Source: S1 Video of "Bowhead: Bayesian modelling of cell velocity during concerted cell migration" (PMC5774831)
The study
The authors wrote software that finds the wound in images of cell monolayers, measures its area and perimeter over time, and derives a collective cell velocity. They test it on MDA-MB-231 human breast cancer cells treated with different siRNAs.

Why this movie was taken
It is an example of wound detection in a zone exclusion assay, where a removable barrier keeps a patch free of cells. These cells received non-targeting siRNA (the control) 48 h before the experiment; imaging followed removal of the barrier. The cells carry diffuse green fluorescent protein (cytoplasm) and a red-tagged histone (nuclei). One greyscale panel is shown, probably the cytoplasmic channel, which the paper used for detection; the movie does not label it. The blue line is the wound border drawn by the software, not a stain. Images were taken every hour at 10x on a PerkinElmer Opera; the printed clock runs from 1 to 11 hours. The original images are 1.3 µm per pixel; the movie may be rescaled and has no scale bar.

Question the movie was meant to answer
What happens to the size and shape of the cell-free zone over time, and how well does the blue outline follow its edge?

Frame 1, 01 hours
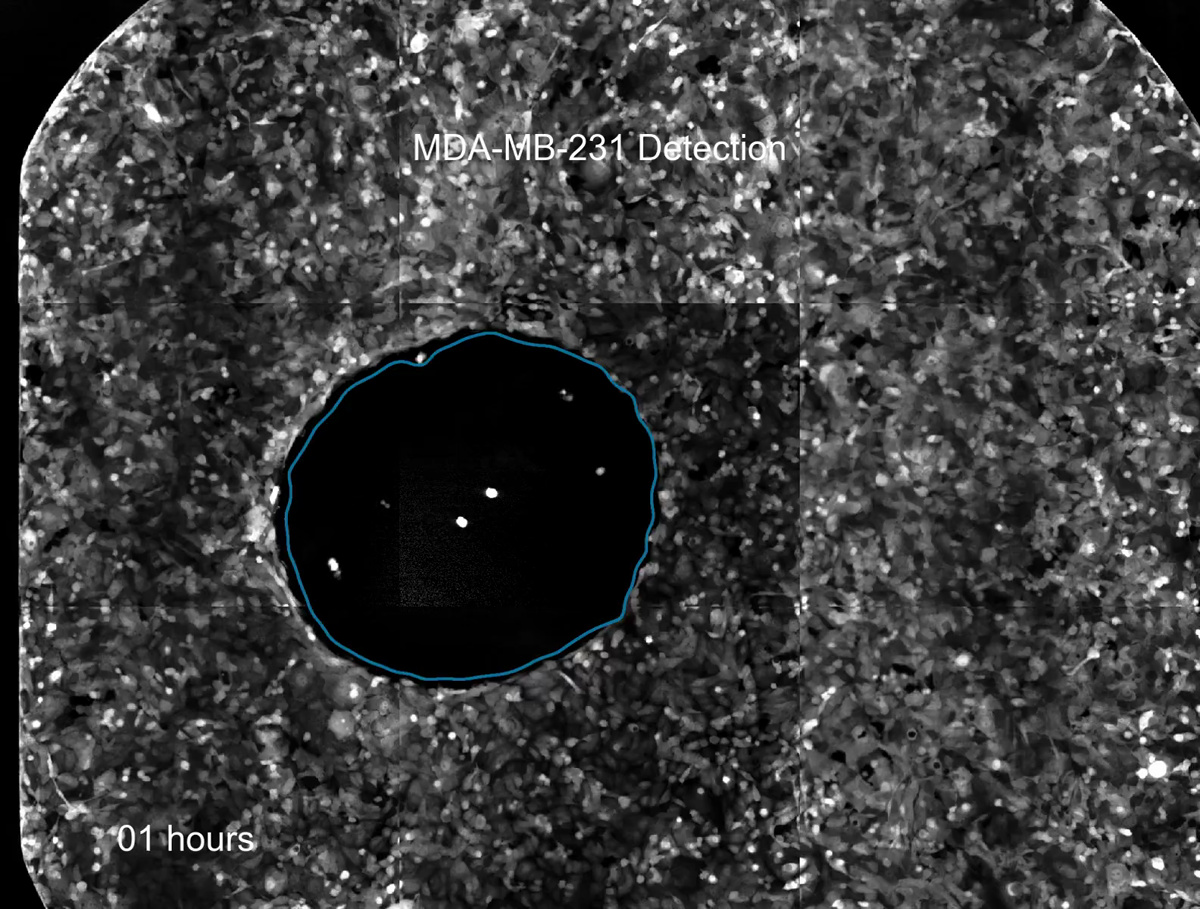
MDA-MB-231 cells, a mesenchymal-like breast cancer line with little E-cadherin, form a crowded sheet around a patch that the barrier kept empty. In other work, these cells advance by Rac- and Arp2/3-driven actin protrusion, integrin grip on the substrate and myosin contraction at the rear, with weak cell-cell junctions, so neighbours coordinate loosely. Removing the barrier frees the border cells from contact on one side without the deliberate wounding of a scratch. The experiment asks how fast they fill that space; non-targeting siRNA sets the baseline for knockdowns.

At 1 hour the sheet has barely begun to invade, if at all. The zone is nearly round with a smooth rim, and many rim cells lie stretched along the edge rather than pointing inward, probably a shape imposed by the barrier. No protruding front is resolved at this scale. The few bright, compact bodies inside are probably rounded, loosely attached cells or debris left behind, not migrants. Brightness steps between stitched tiles should not be read as expression differences.

The outline ignores these bodies and tracks the edge well, but runs slightly inside it on the left and upper left, and dents around one bright rim cell, so it slightly underestimates the empty area.

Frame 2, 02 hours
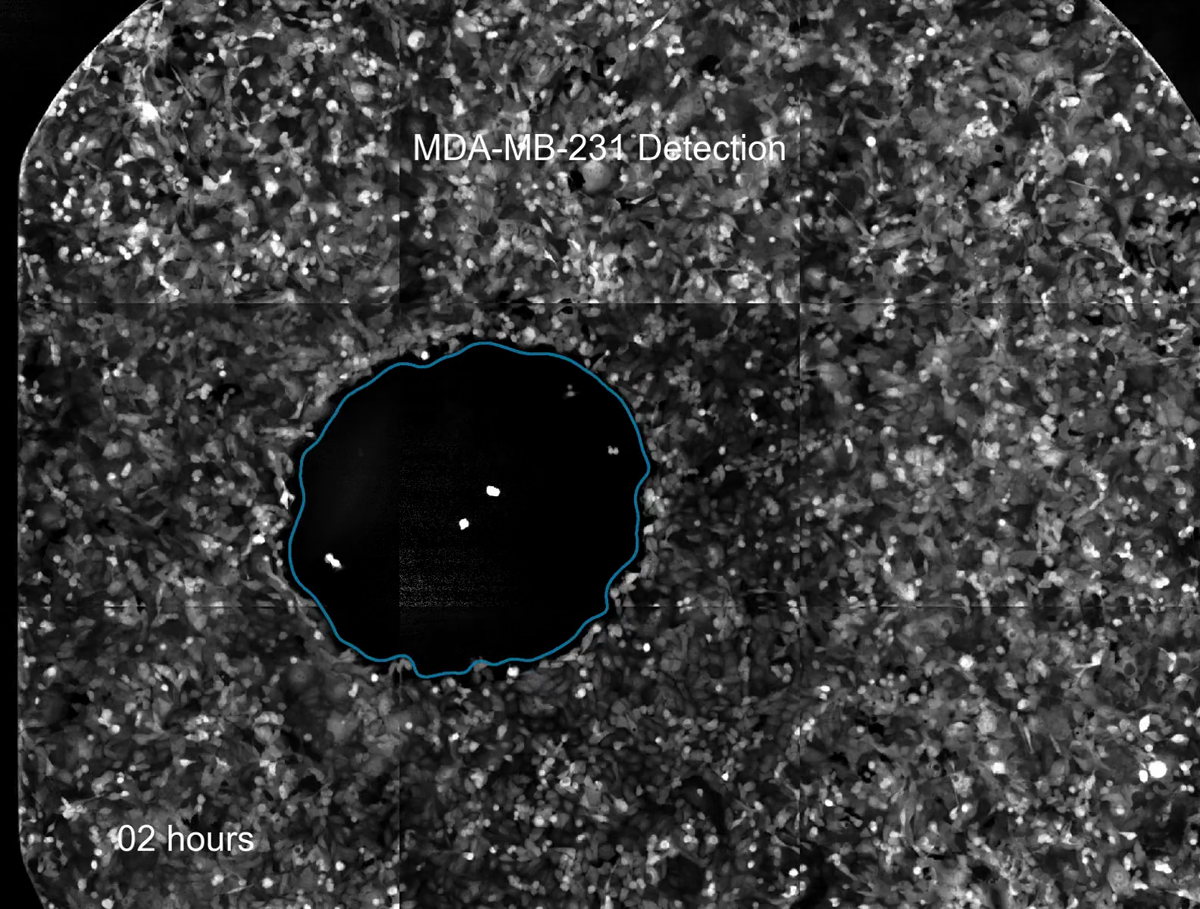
The rim cells are beginning to change from a barrier-shaped border into a migrating front. The smooth band of cells stretched along the upper-left edge has broken into separate cell bodies, some now pointing into the gap, and the rim is scalloped all round; the bias of rim cells to lie along the edge drops by about half. The zone loses about 9% of its area, most on the right and least at the upper left, so invasion is already under way while cells reorient. Probably the newly free side of each border cell is building Rac-driven protrusions and new adhesions. The uneven rim fits loosely coupled cells starting at different times; a taut contractile cable would tend to keep it smooth.

Most bright bodies inside stay near their places and one small one on the right shifts toward the rim, none spreading, so they still do not look like migrants.

The outline follows the larger bumps, especially below, but still runs just inside many cells. The dark, cell-free area shrinks by about the same share as the outlined one, so this hour's closure is mostly real movement.

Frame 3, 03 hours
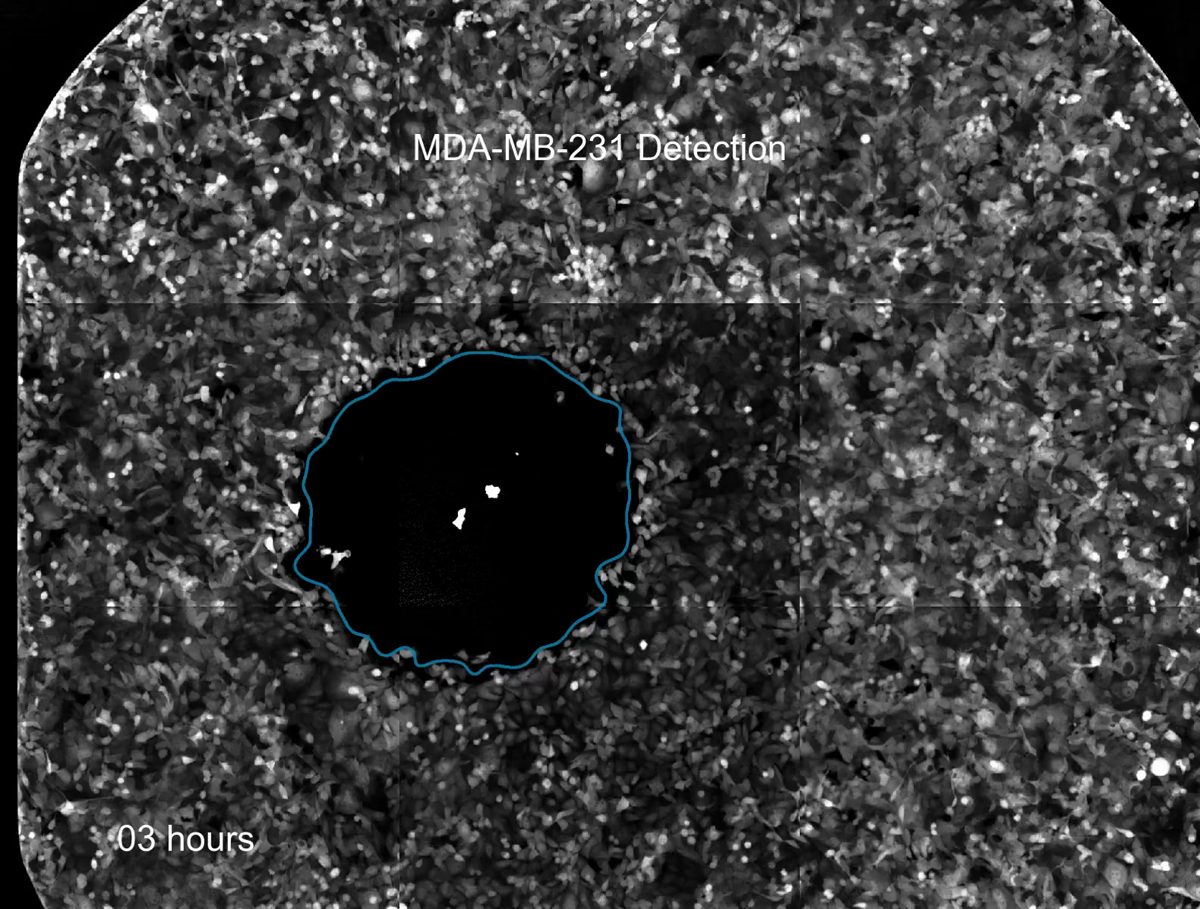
The front keeps invading at nearly the same rate: the zone loses about a tenth of its area, an absolute loss almost equal to the previous hour's. The border cells were therefore already moving while they reoriented, with no sudden start this hour. The advance is uneven, greatest along the right and small at the bottom. On the lower left, a pocket lags where long cells still lie along the rim. Along the upper left, the border has loosened into distinct cell bodies with gaps between them, as expected if weakly joined cells crawl individually, probably by Rac-driven protrusion and integrin traction, rather than being drawn in as a sheet.

Two bright bodies inside now change shape: one extends branches and another elongates. At least the branched one is probably a living cell attaching and spreading, not debris.

The outline follows the lagging pocket and the indentation at the lower right, but still sits inside the left rim and counts area under the isolated cells as empty.

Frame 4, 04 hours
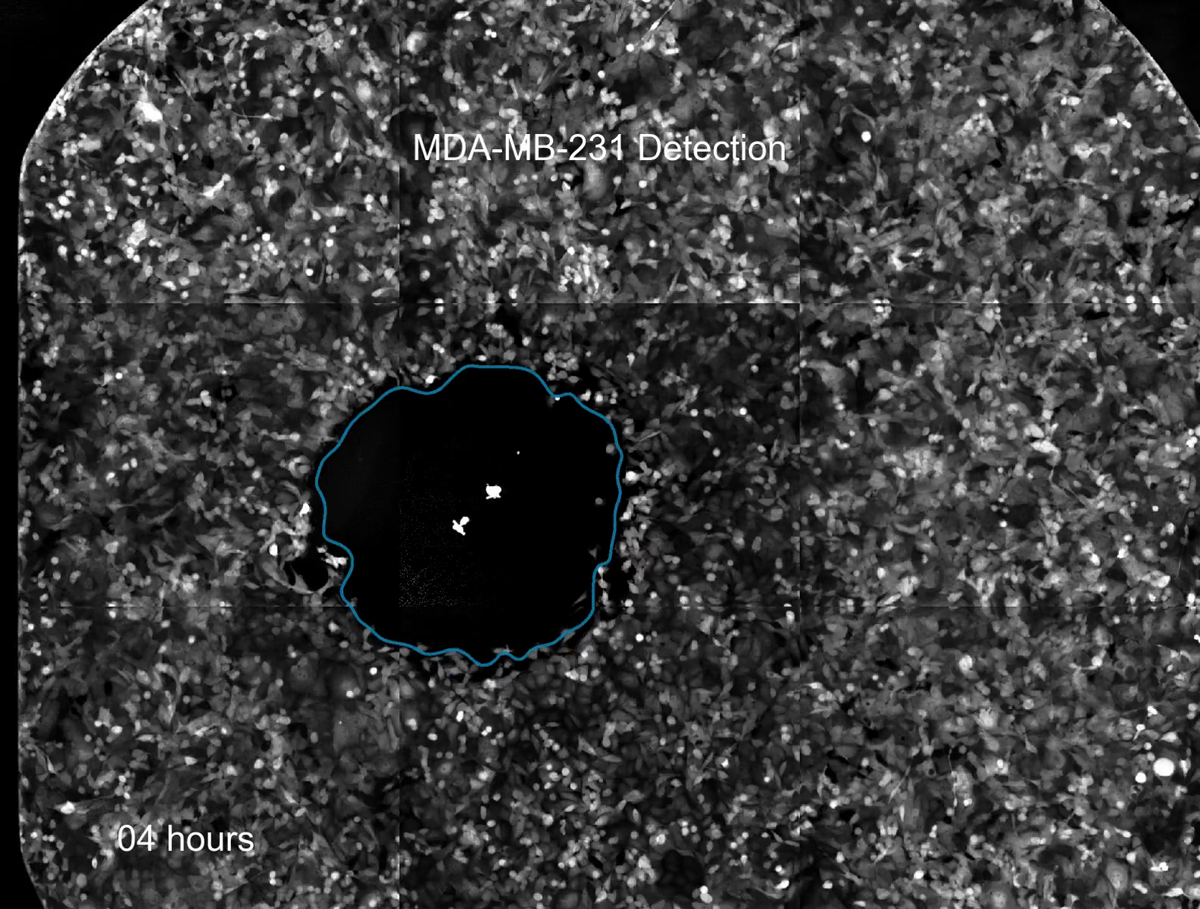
The border cells keep invading from nearly all sides, and the outlined zone loses about a seventh of its area. The top and left, slower before, now move in more than the right, while the lower right hardly moves. The bias of rim cells to lie along the edge has now nearly gone, so most of the rim has probably finished polarising.

On the lower left, the branched cell stays nearly in place while rim cells reach it, leaving a small cell-free pocket behind. Such bridging suits loosely joined cells that probably crawl by their own protrusion and traction: fast and slow neighbours separate, so the front can close around a hole instead of sweeping it shut. One central body also changes from elongated to branched while barely moving, so it is probably another attached, living cell.

The outline now passes inside the branched cell and excludes the pocket, and apparently a smaller gap at the lower right. The dark, cell-free space itself shrinks by only 11 to 13%. Part of this hour's measured closure is therefore a jump in detection, which would inflate the derived velocity. It also still stands off the left rim.

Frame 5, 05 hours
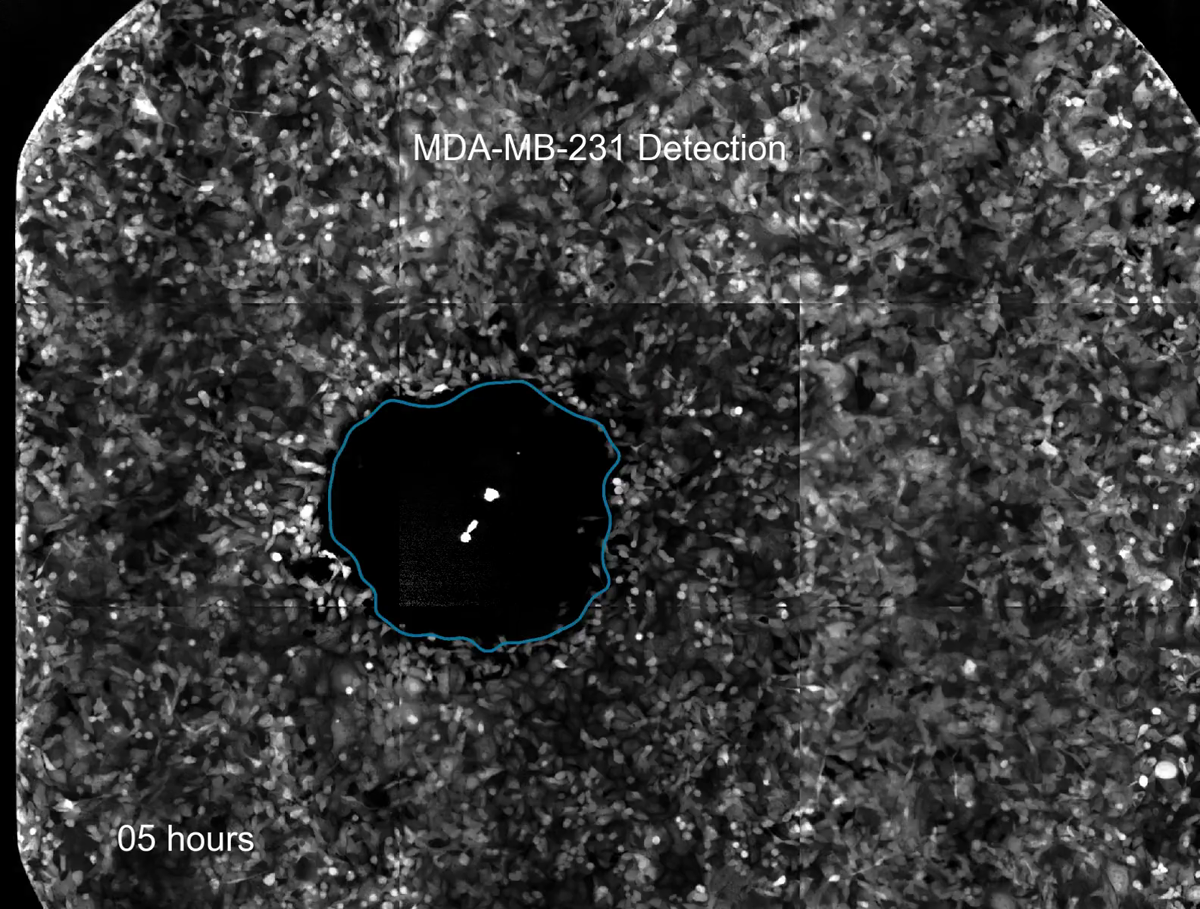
The border cells are in steady invasion: the outlined zone loses about a seventh of its area, slightly less than in the previous hour, with top, bottom, left and right all moving in and the lower right nearly still. On the left, several rim cells now lie lengthwise toward the gap instead of along it, supporting the idea that they have polarised, probably with Rac-driven protrusion in front and myosin contraction behind.

At the lower left, cells crowd into the bypassed pocket and shrink it to a slit, so followers are filling space the front skipped. In the middle, the branched cell becomes two-lobed but hardly moves; it may have retracted its arms or be dividing, and hourly frames cannot decide.

The outline is smoother and follows the rim well, though still standing slightly off the left rim and enclosing a few dim cells on the right as empty space. Filling of the already excluded pocket goes uncounted, so last hour's inflated closure is partly offset here: the dark, cell-free space shrinks by about a sixth, a larger real step than the outline reports and larger than the hour before.

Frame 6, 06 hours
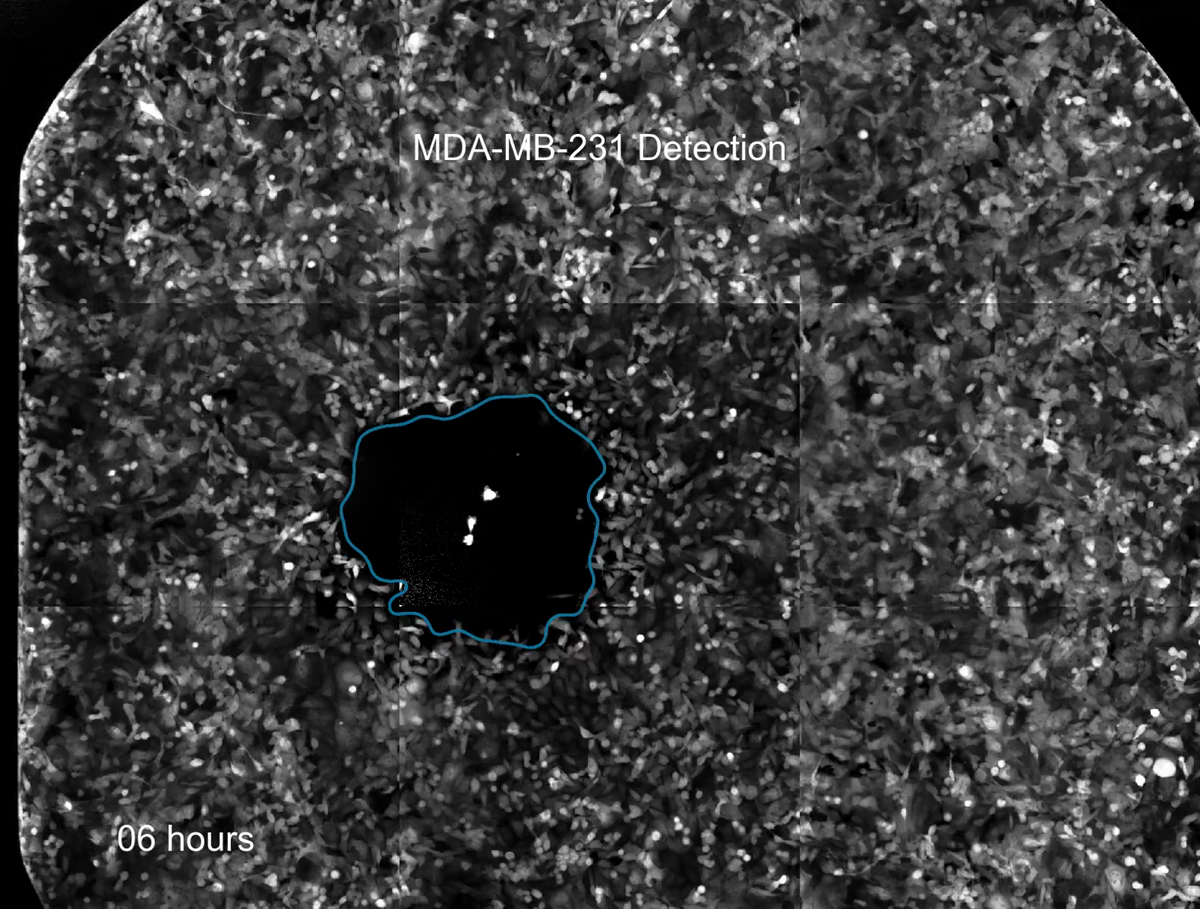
The border cells are still invading, and the outlined zone loses more than a sixth of its area, a larger share than in the previous hour. The top, left and right rims all move in while the bottom barely shifts, so closure remains uneven, as expected if each cell largely sets its own pace.

The lower left advances about as far as the top and upper left. Cells that were clustered behind the old pocket have spread apart and lengthened toward the gap, probably crawling by Rac-driven protrusion and integrin traction, and loosely spaced cells now occupy much of the pocket. The branched cell, earlier nearly stationary, has shifted inward with them. In the centre, the two-lobed body keeps its lobes, now joined only by a thin neck, without moving off, so division remains possible but unproven.

The outline hooks around one cell pointing inward at the lower left. That cell lies on a tile seam, so the notch's exact shape is doubtful. It adds perimeter but little area. A few dim bodies on the right still count as empty.

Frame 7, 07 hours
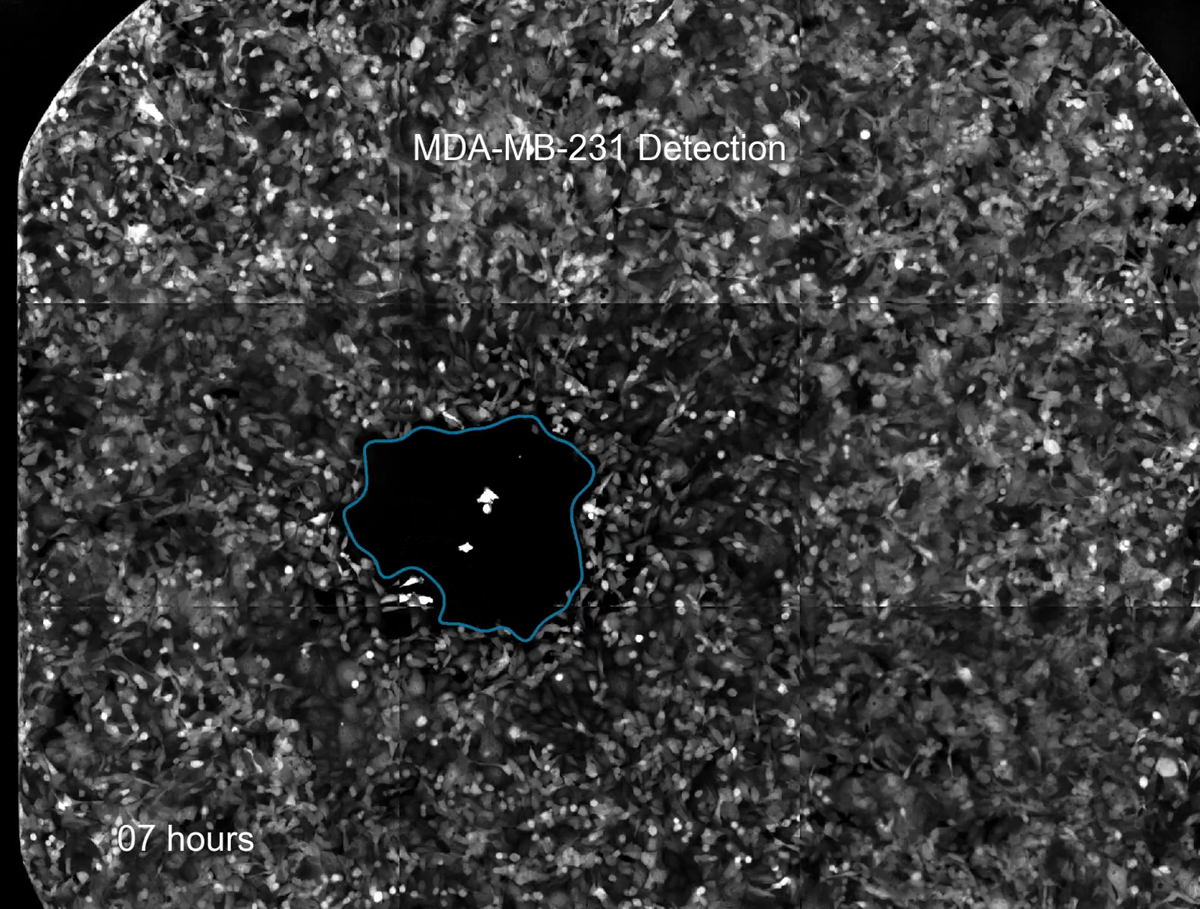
The border cells keep up their pace: the outlined zone loses more than a fifth of its area, the largest share so far, but the absolute area gained is close to the previous hour's. Most of the rise in share is therefore geometric, the same gain taken from a smaller zone. The top rim moves in clearly and the right rim passes the dim bodies once counted as empty space. The leftmost tip hardly moves and the bottom gains little, so the zone becomes more lobed, as expected of loosely coupled cells crawling at their own pace.

At the lower left, a few elongated cells now lie ahead of their neighbours with dark gaps around them, so last hour's notch was a real advance. They probably crawl by Rac-driven protrusion and integrin traction, too weakly joined to pull a continuous sheet along.

In the centre, the two-lobed body appears to have separated: one part remains below and another probably lies against the upper cell. This fits division or two touching cells parting.

The outline excludes the gaps around the lower-left cells, so part of this hour's measured closure is a detection jump.

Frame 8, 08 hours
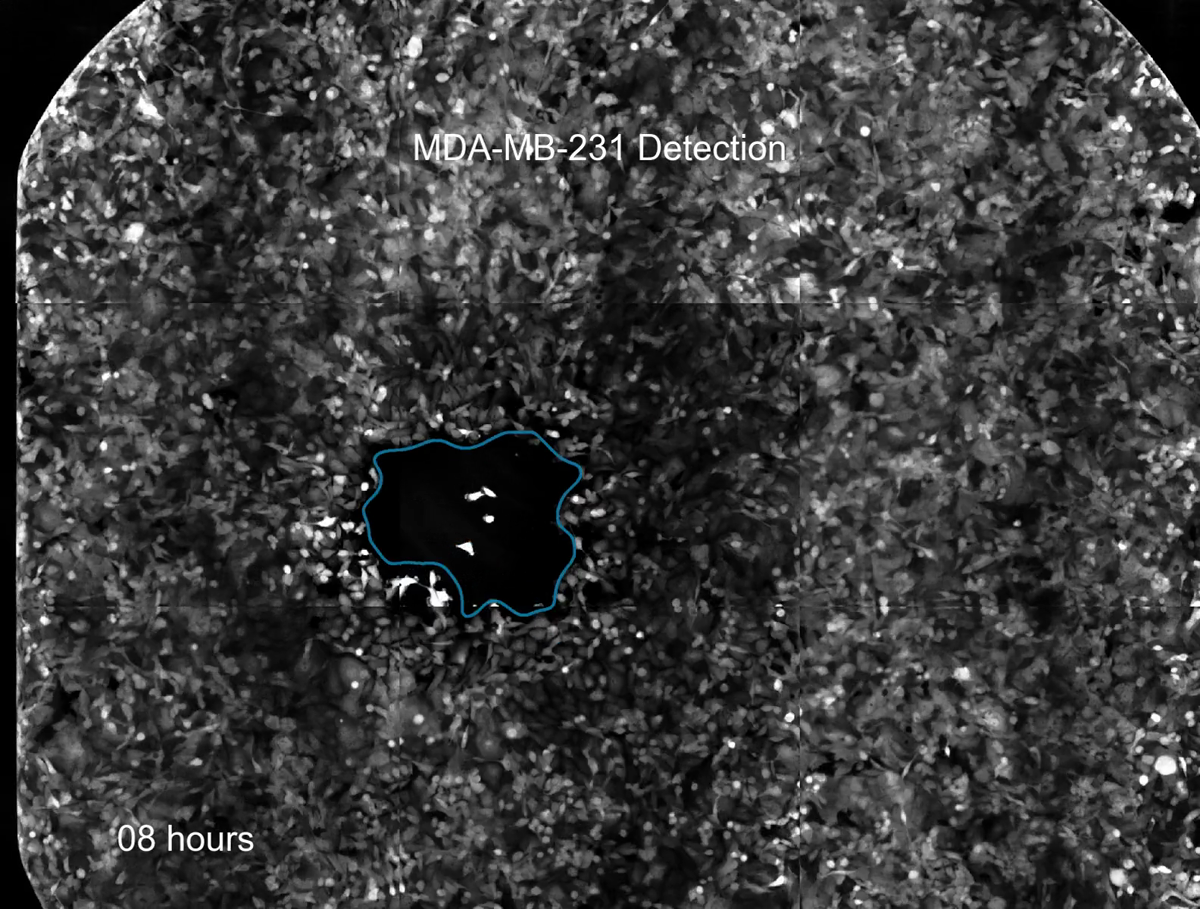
The border cells keep closing the gap, and by eye the zone loses about a quarter of its area. Much of this rise from last hour's fifth is geometric: similar inward crawling removes a larger share of a smaller zone, so it need not mean faster cells. The bottom rim and leftmost tip, which lagged last hour, now clearly advance. This fits loosely coupled cells, each probably driven by its own protrusion and traction.

At the lower left, the leading cells have become branched and joined by a thin process, with dark space behind them. This suggests spreading along with forward movement.

In the centre, the round body has parted from the upper one, which now looks like two elongated cells touching. The lower cell has become triangular, so these are probably attached, living cells. Division remains unproven.

The outline follows the inward bulge on the right, but at the bottom it encloses bright fragments on the tile seam, probably clipped cells. At the lower left it again excludes cell-free space.

